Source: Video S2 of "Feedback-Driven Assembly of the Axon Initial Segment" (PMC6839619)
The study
The authors use cultured neurons, cell lines and purified proteins to ask how membrane, scaffold and microtubule-associated proteins, including Ankyrin-G and TRIM46, work together at the start of the axon.

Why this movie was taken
It is part of the cell-free tests of what TRIM46 does to microtubules by itself, without Ankyrin-G. Microtubules grow from stabilised (GMPCPP) rhodamine-labelled seeds fixed to the glass, in 15 µM porcine brain tubulin with 20 nM mCherry-EB3 (binds growing microtubule ends) and 20 nM GFP-TRIM46. Free tubulin is not stated to be labelled here. By their tags, green should be GFP-TRIM46 and magenta both the seeds and mCherry-EB3; the caption does not give the colours. TIRF microscopy at 30 °C, single panel. Arrow: a bundle of two microtubules; arrowhead: a single microtubule. 301 frames were recorded, 2 s apart, clock 00:00 to 10:00 min; the file has extra repeated frames. Scale bar 5 µm.

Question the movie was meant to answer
Where does TRIM46 bind, and how do the ends of single and bundled microtubules grow and shrink over time in its presence?

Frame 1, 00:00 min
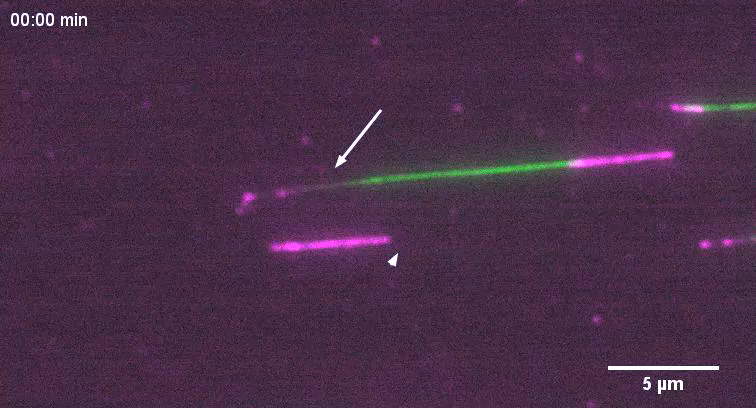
This cell-free system reduces microtubule behaviour to a few parts. GMPCPP seeds resist disassembly and template new lattice from free tubulin. GTP-tubulin adds at the ends, and when the stabilising GTP-rich cap is lost the lattice shrinks, until rescue or the seed stops it. EB3 recognises the cap region, so it should mark growing ends. In neurons, TRIM46 is known to associate with parallel, plus-end-out bundles in the proximal axon. The test here is whether TRIM46 alone prefers bundles and changes how their ends grow, shrink and recover.

At the start, GFP-TRIM46 already decorates about 9–10 µm of the arrowed bundle, beginning at the seed's edge and leaving most of that seed bare. Its signal drops sharply toward the far end, probably where two overlapping microtubules give way to one, though sparse binding on newer lattice would look similar. The spots beyond could be EB3-bound ends or seed fragments; only movement will tell. At the arrowhead, the single seed carries no detectable TRIM46 or clear extension. Because free tubulin is probably unlabelled, a short bare extension could go unseen. At upper right, TRIM46 overlaps part of another seed, so seed lattice does not exclude it, and neighbouring microtubules may matter.

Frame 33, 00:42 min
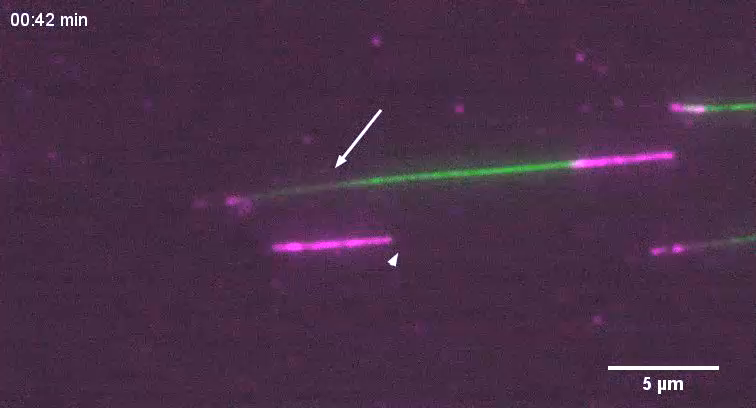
The bundled microtubules are growing at their plus ends. Two EB3 spots at the arrowed bundle's far end travel outward together, covering about 2.2 µm in 42 s (roughly 3 µm/min) and staying about 1.5 µm apart, so they are EB3-capped ends, probably one per microtubule, pointing the same way. A small spot that stays behind is not a growing end. The pair at lower right advances at a similar rate.

GFP-TRIM46 does not ride these tips. Its strong zone keeps the same outer border, while only weak signal follows over new lattice. Since both ends lie beyond that border, my earlier idea that the drop marks two microtubules becoming one looks less likely; TRIM46 probably loads slowly onto younger lattice.

At the arrowhead, the seed end appears to extend about 0.5 µm, with an EB3 spot at 00:20, but by 00:28 it is gone, suggesting brief growth then catastrophe. TRIM46 is undetectable there. One such episode cannot show that TRIM46 protects the bundle.

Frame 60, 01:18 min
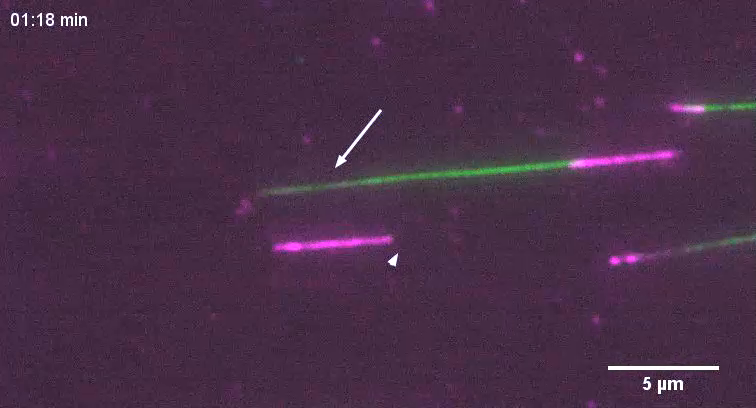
The two ends of the arrowed bundle switch from growth to catastrophe separately. The leading microtubule loses its EB3 spot between 00:54 and 01:00, while the trailing one keeps growing at about 3.5 µm/min until at least 01:12. By 01:18 that cap is gone too, and detectable TRIM46-coated lattice ends about 3 µm behind its last position. If this edge is the true microtubule end, shrinkage was around 30 µm/min or faster, a plausible rate for uncapped GDP lattice; a bare tip or one lifted out of the TIRF field could exaggerate it. So TRIM46 on the older lattice does not prevent catastrophe at distant, sparsely coated tips. TRIM46 on the remaining outer lattice looks brighter, supporting gradual loading. Whether the dense zone stops shrinkage is untested.

The lower-right pair keeps growing at about 3 µm/min, its TRIM46 still lagging behind. The arrowhead seed's plus end stays quiet after its first failed outgrowth. Its opposite, presumably minus, end instead puts out a faint EB3-marked extension of about 0.6 µm from about 01:00 and loses it by 01:18, again without detectable TRIM46.

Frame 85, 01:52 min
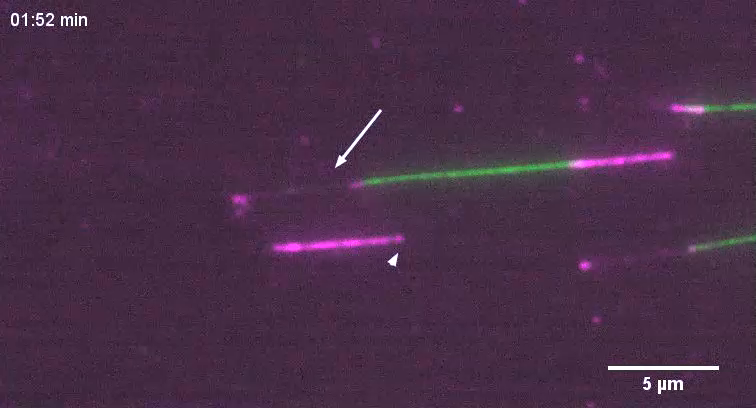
The arrowed bundle's two microtubules are both rescued, but at different places. One regrows from within the weakly coated outer stretch: an EB3 cap reappears by 01:24–01:28 and then advances at about 3.5 µm/min. Its partner keeps shrinking, with the TRIM46 edge retreating about 2.6 µm in 4 s, then stops near the dense zone's outer border by 01:36. EB3 appears there at 01:40, and the end slowly regrows.

As the partner shrinks, TRIM46 almost vanishes within about 10 s from the surviving single microtubule beyond it, so TRIM46 prefers paired lattice. The weak outer stretch had been paired but young, which means the border seen at the start marked where loading had caught up, not where two microtubules became one. Only now do both boundaries coincide. The lower-right pair repeats this: one cap is lost, TRIM46 retreats, and the leading tip grows on nearly bare, with EB3 now at the retreated edge.

Dense TRIM46 probably promotes rescue, but the outer rescue shows it isn't required. The arrowhead microtubule grows about 0.7 µm, collapses to its seed by 01:46, then restarts, without detectable TRIM46.

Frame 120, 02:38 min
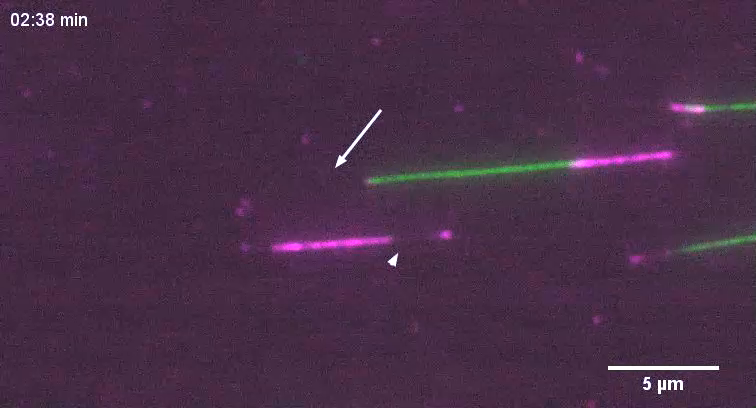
The arrowed bundle loses both outer extensions, yet its dense TRIM46 zone survives almost unchanged. The leading microtubule grows at about 4 µm/min until 02:16, then loses its EB3 cap by 02:22. Its partner falls back about 0.4 µm to the border, is capped again by 02:00, advances at 2–3 µm/min, and still has weak EB3 at 02:30, but by 02:38 that too is gone and TRIM46 ends abruptly near the old border. Both microtubules probably stopped near there, although an end that retreated a little under the coat could be missed if dense TRIM46 stays on its partner. This second halt strengthens the case that dense TRIM46 resists depolymerization, although renewed growth isn't yet visible.

At lower right, the leading cap vanishes by 02:30 while the partner keeps growing at about 3 µm/min, TRIM46 trailing roughly 2 µm behind.

The arrowhead microtubule now grows steadily at 2.7 µm/min, reaching about 2.5 µm beyond its seed without detectable TRIM46, so growth doesn't require bundling. From about 02:06 a fainter EB3 spot also creeps from its opposite, presumably minus, end at a little over half that speed.

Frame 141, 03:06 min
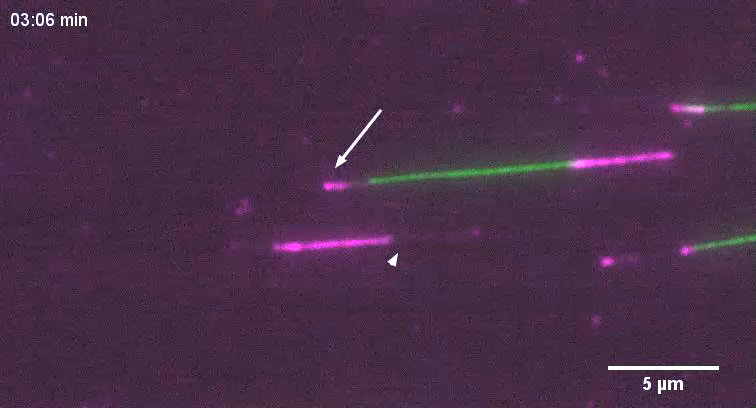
The arrowed bundle is rescued a second time at its dense TRIM46 border. EB3 gathers at the edge by 02:42, then moves outward at about 4 µm/min. The elongated comet resolves by 03:04 into two caps roughly 0.3 µm apart, so both microtubules were probably rescued here and now grow almost together. The roughly 2 µm of lattice behind them is therefore paired, yet it carries only a trace of TRIM46, as expected if loading is slow. The dense border itself stays put. Regrowth from the same place strengthens the idea that a dense TRIM46 coat halts shrinkage and allows a new GTP cap to form.

The lower-right bundle shows where such a rescue can start. Its TRIM46 retreats to a sharp edge, then EB3 appears about 0.8 µm inside the coat by 02:50–02:52 and moves outward through it, while the coat's edge stays still. The end had probably shrunk a little way under the coat, with TRIM46 staying on its partner. Its leading partner keeps growing at about 3 µm/min on nearly bare lattice.

The arrowhead microtubule grows at about 2.9 µm/min to 3.8 µm beyond its seed, still without detectable TRIM46. Its cap dims at 03:06, possibly heading toward catastrophe.

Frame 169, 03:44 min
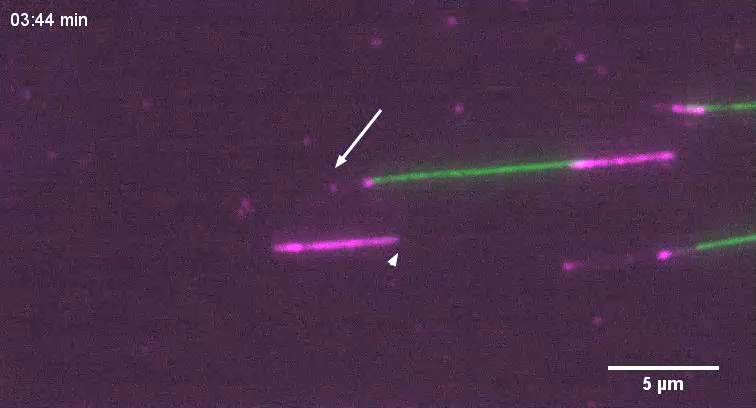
The arrowed bundle keeps its dense TRIM46 lattice while the ends beyond it turn over. The trailing of its two caps disappears at 03:08–03:10, and that end falls back almost 1 µm. It regains EB3 by 03:14 about 0.4 µm beyond the border, advances at roughly 3.5 µm/min, then dims and stalls from about 03:34. Its leading partner grows until about 03:24, then loses its EB3 cap. The trace of TRIM46 behind the stalling end fades by 03:36, so the leading microtubule probably shrank past it. EB3 reappears at the unmoved border by 03:44, consistent with a further rescue there, while the faint outer spot is probably the stalled tip.

At lower right, the trailing end shrinks only about 0.5 µm into TRIM46-coated lattice before EB3 returns by 03:18 and growth resumes at about 3.6 µm/min.

The arrowhead microtubule offers the contrast: despite its dimming cap, it grows to about 4.2 µm, then collapses between 03:18 and 03:24, apparently back to its seed. A short extension appears by 03:44. Its opposite-end outgrowth also disappears. Without detectable TRIM46, no rescue along the lattice is seen, though one long collapse cannot prove the difference.

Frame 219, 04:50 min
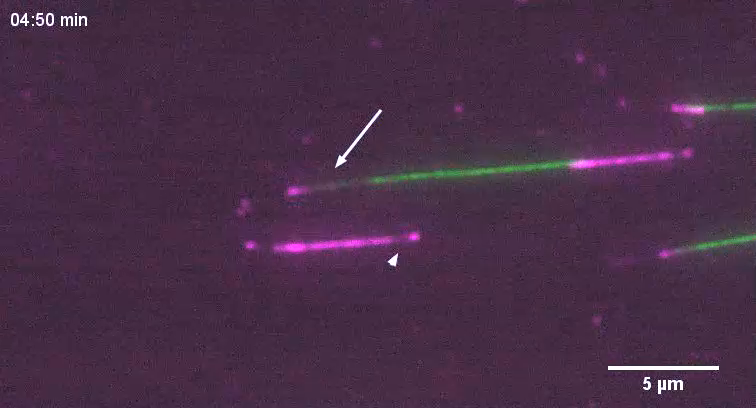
Both microtubules of the arrowed bundle have now been rescued at the dense TRIM46 border and regrow almost in step. The faint outer tip is lost by 03:54, when a second EB3 cap appears at the border behind the first. The caps then advance at about 3.5 µm/min, 0.5–0.8 µm apart, nearly merging by 04:50, about 3.5 µm out. The lattice behind both is therefore paired, yet TRIM46 fills it only weakly and gradually, supporting slow loading onto young overlaps.

At lower right, the leading microtubule disappears between 04:28 and 04:40 and probably shrinks past its partner. TRIM46 again vanishes from the partner's remaining single lattice, about 3 µm of paired lattice having been lost at the leading end's expense. EB3 then sits about 0.6 µm beyond the retreated edge, consistent with another rescue in coated lattice.

The arrowhead microtubule loses one short outgrowth by 04:06, then extends about 1 µm from each seed end without detectable TRIM46. An EB3-capped extension also emerges from the arrowed seed's opposite, presumably minus, end.

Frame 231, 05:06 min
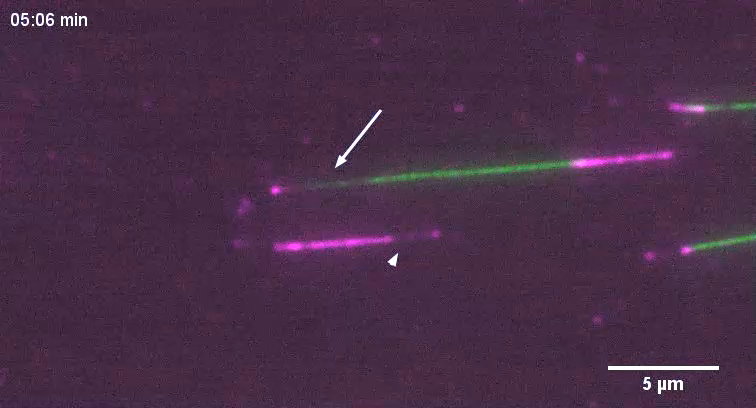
The lower-right bundle is rescued again in TRIM46-coated lattice, after a longer collapse. The microtubule whose tip led had lost its cap by 04:50 and probably shrinks past its partner, nearly 4 µm in all: between 04:52 and 04:58 TRIM46 retreats to a sharp edge, while a faint EB3-marked tip remains ahead on the partner. By 05:00 EB3 gathers at the retreated edge, and by 05:06 both ends are growing outward about 1.7 µm apart. TRIM46 nearly vanishes between them, again fitting its preference for paired lattice.

The arrowed bundle's two plus ends now appear as one compact EB3 spot, advancing 0.75 µm in 16 s (about 2.8 µm/min). TRIM46 behind them stays sparse and the dense border does not move, so loading takes longer than this interval. On the seed's opposite end, the short extension loses its EB3 cap by about 05:00; faint signal stays in place, so it may have paused rather than collapsed.

The arrowhead microtubule grows at about 3.5 µm/min to 2 µm beyond its seed, and more slowly at its other end, without detectable TRIM46. EB3 dims at both tips by 05:06, but neither has visibly collapsed.

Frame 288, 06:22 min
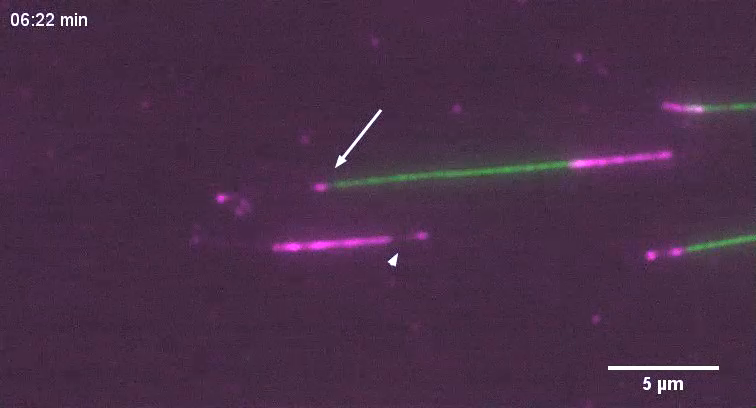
The arrowed bundle now shows TRIM46 loading and rescue together. Its two caps separate after 05:14: one end falls back about 1 µm in sparsely coated lattice and regrows by 05:28, a second rescue outside the dense zone, while the other stalls as a faint outer spot. Weak TRIM46 thickens over the paired extension, roughly doubling in the minute before 05:44. Then the stalled microtubule probably shrinks past its partner, and by 05:56 TRIM46 ends sharply about 1.5 µm beyond the old dense border. EB3 gathers at this new edge by 06:00 and creeps outward, so the rescue site has moved outward along with the coat. The survivor grows at about 3.3 µm/min, 4.5 µm ahead on lattice without detectable TRIM46.

At lower right, the outer cap is lost and TRIM46 retreats by 05:56. The other tip is lost by 06:10, and by 06:22 two EB3-marked ends regrow from coated lattice.

The arrowhead's plus end collapses to its seed by 05:20 and restarts at about 06:00. Its presumed minus end grows steadily at about 1.5 µm/min to 3.6 µm, so its earlier dimming did not signal catastrophe. Neither end carries detectable TRIM46.

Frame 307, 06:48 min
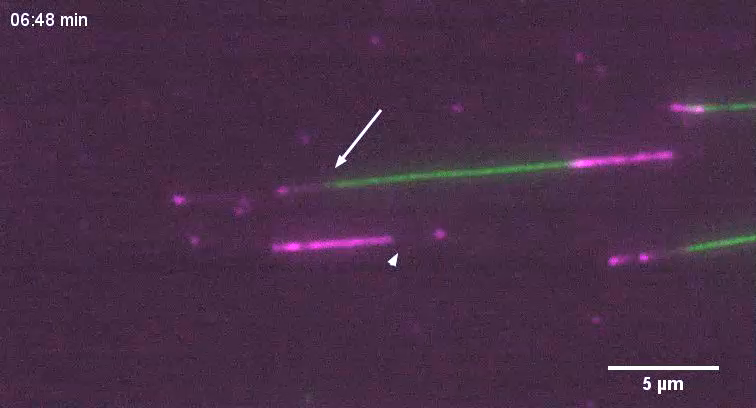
The arrowed bundle has moved from rescue into sustained growth. The rescued trailing end, which had been creeping, now carries its EB3 cap outward at about 4 µm/min; the leading cap advances at about 4.5 µm/min, keeping the tips 4.5–4.7 µm apart. TRIM46 does not follow: its sharp edge stays put while roughly 2.2 µm of regrown lattice, probably paired with its partner's, remains almost unloaded. This supports slow TRIM46 loading and suggests that once a cap forms at the coat, TRIM46 need not stay at the tip.

At lower right, both rescued ends likewise grow at about 3.5–3.9 µm/min, ahead of a stationary TRIM46 edge.

The arrowhead's plus end grows from about 1.4 to 2.2 µm at only 1.7 µm/min, without detectable TRIM46. It grew faster earlier, so this slowness alone does not show a TRIM46 effect. Its presumed minus-end spot stays about 3.5 µm from the seed, suggesting a pause, though a stuck particle could look similar. No clear catastrophe is visible.

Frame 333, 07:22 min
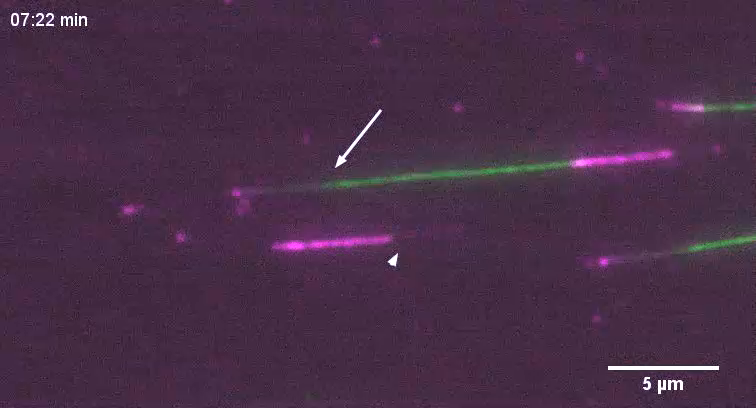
Both plus ends of the arrowed bundle stay in uninterrupted growth. The leading cap advances at about 4 µm/min and the rescued trailing cap at 3.6 µm/min, keeping them nearly 5 µm apart. TRIM46's dense edge has not moved, but weak signal now spreads over the lattice behind the trailing cap and not beyond it. This fits slow loading confined to paired microtubules.

At lower right, the leading cap fades by about 07:04 and its tip nearly stalls, while the trailing end grows at about 3.2 µm/min and closes to within roughly 0.6 µm. The stalled tip has not visibly shrunk.

The arrowhead's plus end grows at about 2.7 µm/min to 3.4 µm beyond its seed, then loses its cap by 07:22. A faint trace of lattice may remain, so catastrophe is likely but not yet complete. Its opposite-end spot has advanced about 0.6 µm, so it is a slowly growing tip rather than the stuck particle I considered. A similarly slow EB3-marked tip extends about 2 µm from the arrowed seed's presumed minus end. None of these single extensions carries detectable TRIM46.

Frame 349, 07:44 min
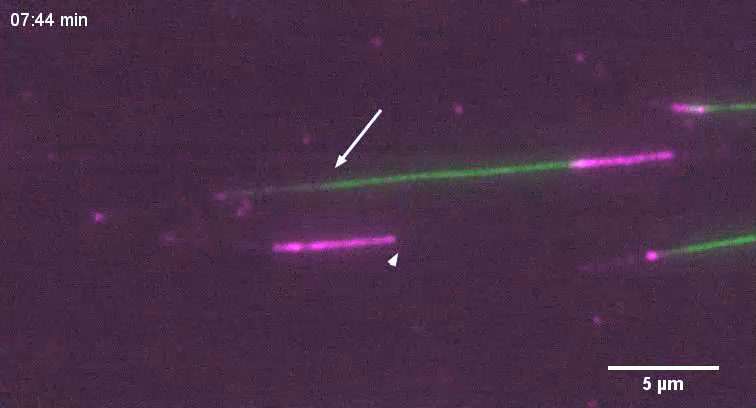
The lower-right bundle gives another partial collapse and quick rescue. Its stalled leading microtubule probably undergoes catastrophe and shrinks past its partner: within 4–6 s TRIM46 retreats about 3 µm and nearly vanishes from the surviving single lattice. Shrinkage stops about 1 µm outside the dense TRIM46 border, where the coat is weak. EB3 caps this end by 07:32, and it then regrows at roughly 3 µm/min. Partial loading may therefore be enough for rescue, though spontaneous rescue remains possible. The partner's tip advances until its cap dims from 07:40.

The arrowed bundle's leading end grows at about 3.8 µm/min, while the trailing end slows to about 2 µm/min and its EB3 cap dims from 07:38, perhaps nearing catastrophe. Its dense TRIM46 edge holds.

The arrowhead's plus-end trace disappears by 07:26, completing its collapse to the seed, with no clear regrowth by 07:44. Its presumed minus end still creeps outward at about 1.5 µm/min as its cap dims. The cap at the arrowed seed's presumed minus end has also dimmed by 07:40. Neither single extension carries detectable TRIM46.

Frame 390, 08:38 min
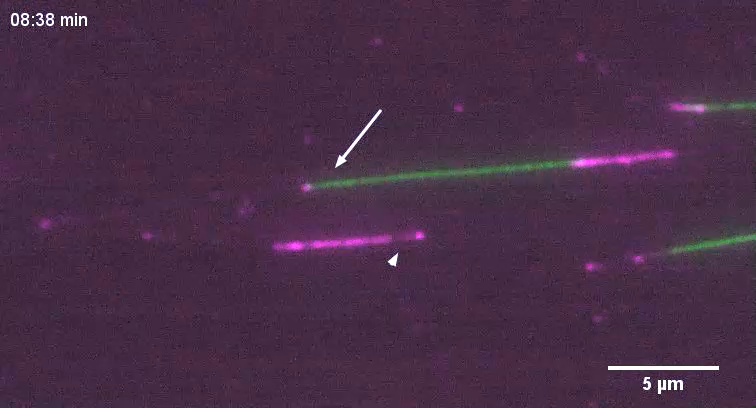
Rescue again happens at the TRIM46 coat, and the coat has thickened outward. The arrowed bundle's trailing microtubule holds its dimly capped tip until about 07:50, then loses about 4 µm by 08:02, stopping roughly 1 µm beyond the earlier dense border, where TRIM46 now ends sharply. EB3 gathers there by 08:10, the end extends about 0.6 µm, drops back by 08:28, and is capped again at 08:38. The coat therefore seems to limit shrinkage without guaranteeing sustained growth. Its partner grows on at about 2.7 µm/min, without detectable TRIM46.

At lower right, the two microtubules swap the lead. The outer one, whose cap had dimmed, collapses about 4 µm by 08:02, passing its partner, and halts at the TRIM46 edge. It regains EB3 and regrows at about 2.4 µm/min, while the partner, rescued at 07:32, advances at about 3 µm/min.

The arrowhead's plus end grows 0.9 µm, collapses to its seed by 08:10, then restarts, reaching about 1.2 µm. Its minus end pauses, then regains a bright cap and resumes slow growth, so TRIM46 isn't needed to survive a stall.

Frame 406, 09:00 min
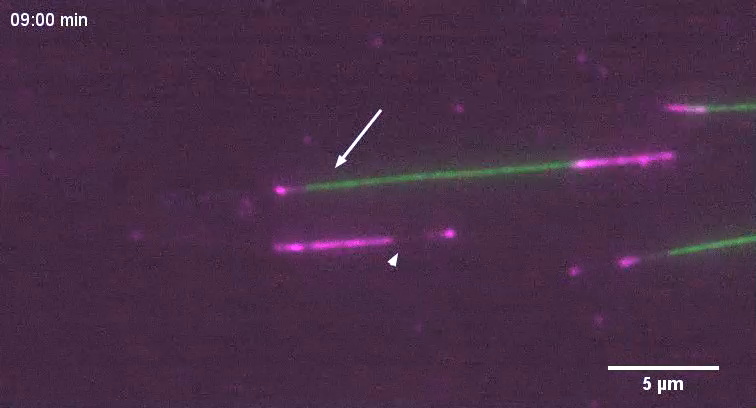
The arrowed bundle's trailing microtubule turns its uncertain rescue into sustained growth. Its EB3 cap barely moves until 08:44, then brightens and advances about 1 µm by 09:00, roughly 3.8 µm/min. TRIM46's sharp edge stays put, leaving the new lattice almost bare. A lag before outgrowth probably reflects rebuilding of a GTP cap at the coat. The partner far ahead slows, loses its EB3 signal by 08:56 and is no longer visible; catastrophe is likely, but single lattice carries no detectable TRIM46, so how far it has shrunk cannot be read.

At lower right, both ends grow slowly (about 1.5–2 µm/min overall). The trailing one pauses with a dim cap until about 08:52, then regains EB3 and advances, without TRIM46 at its tip, so a stall outside the coat need not lead to collapse.

The arrowhead's plus end grows steadily at about 3.7 µm/min to 2.6 µm beyond its seed, as fast as the bundled end. TRIM46's contribution therefore looks like limiting loss rather than speeding growth. Its presumed minus end creeps on at about 1.3 µm/min.

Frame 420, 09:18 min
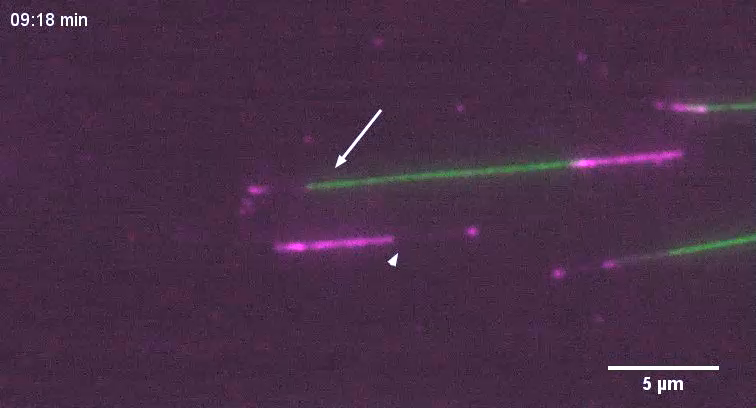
The arrowed bundle loses its far partner while its other microtubule grows steadily. That end's EB3 comet moves outward about 1.2 µm in 18 s (about 4 µm/min) from the stationary TRIM46 edge. Until about 09:12 weak TRIM46 lies on the new lattice behind it, so this stretch is still paired; by 09:16–09:18 that TRIM46 is gone. The partner, last capped around 08:54 some 11–12 µm farther out, has therefore probably shrunk back past the growing end, at roughly 40 µm/min. About 2.3 µm of the survivor's lattice is left bare because it is now single.

At lower right, the leading microtubule grows at about 2.5 µm/min. The trailing one advances roughly 0.7 µm by 09:08, then stalls as its cap turns diffuse and dim, and a compact EB3 spot returns by 09:16 without visible shrinkage. Weak TRIM46 is spreading over the paired lattice behind it, again consistent with gradual loading.

The arrowhead's plus end reaches about 3.6 µm beyond its seed at roughly 3.3 µm/min, without detectable TRIM46, so bundling still gives no clear growth-rate advantage. Its presumed minus-end cap has become almost undetectable, about 6 µm out. That may mean a pause or early catastrophe, but shrinkage of the unlabelled lattice cannot be read.

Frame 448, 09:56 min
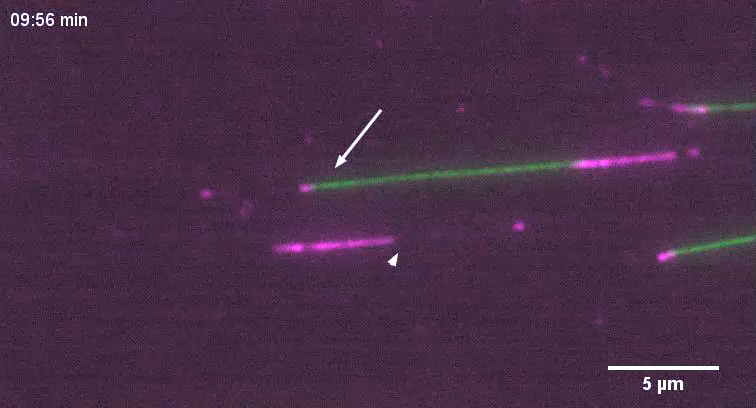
TRIM46-coated lattice again acts as a rescue zone, for both bundles. In the arrowed bundle, faint EB3 appears at the coat's edge by 09:22 and a second spot about 1.2–1.4 µm inside it by 09:28. The inner spot moves outward through the coat, reaches the edge by about 09:48 and becomes a bright cap. The lost partner had therefore probably shrunk some way under the coat before rescue, yet dense TRIM46 there did not fall. Its border thus need not mark a microtubule end, and dense TRIM46 may stay on a lone microtubule, unlike the weak young coat. The other microtubule keeps growing at about 3.6 µm/min, 4.4 µm ahead.

At lower right, both ends grow at 2–3 µm/min until 09:36, then lose their bright caps by 09:44. Weak TRIM46 on the young paired lattice disappears next, and by 09:56 strong EB3 sits at the dense border, perhaps capping both rescued ends. About 3 µm of lightly coated lattice was lost, weakening my suggestion that partial loading is enough.

The arrowhead's plus end reaches 5.6 µm at 3.3 µm/min without detectable TRIM46, its longest growth yet. TRIM46 thus seems to limit shrinkage rather than enable growth.

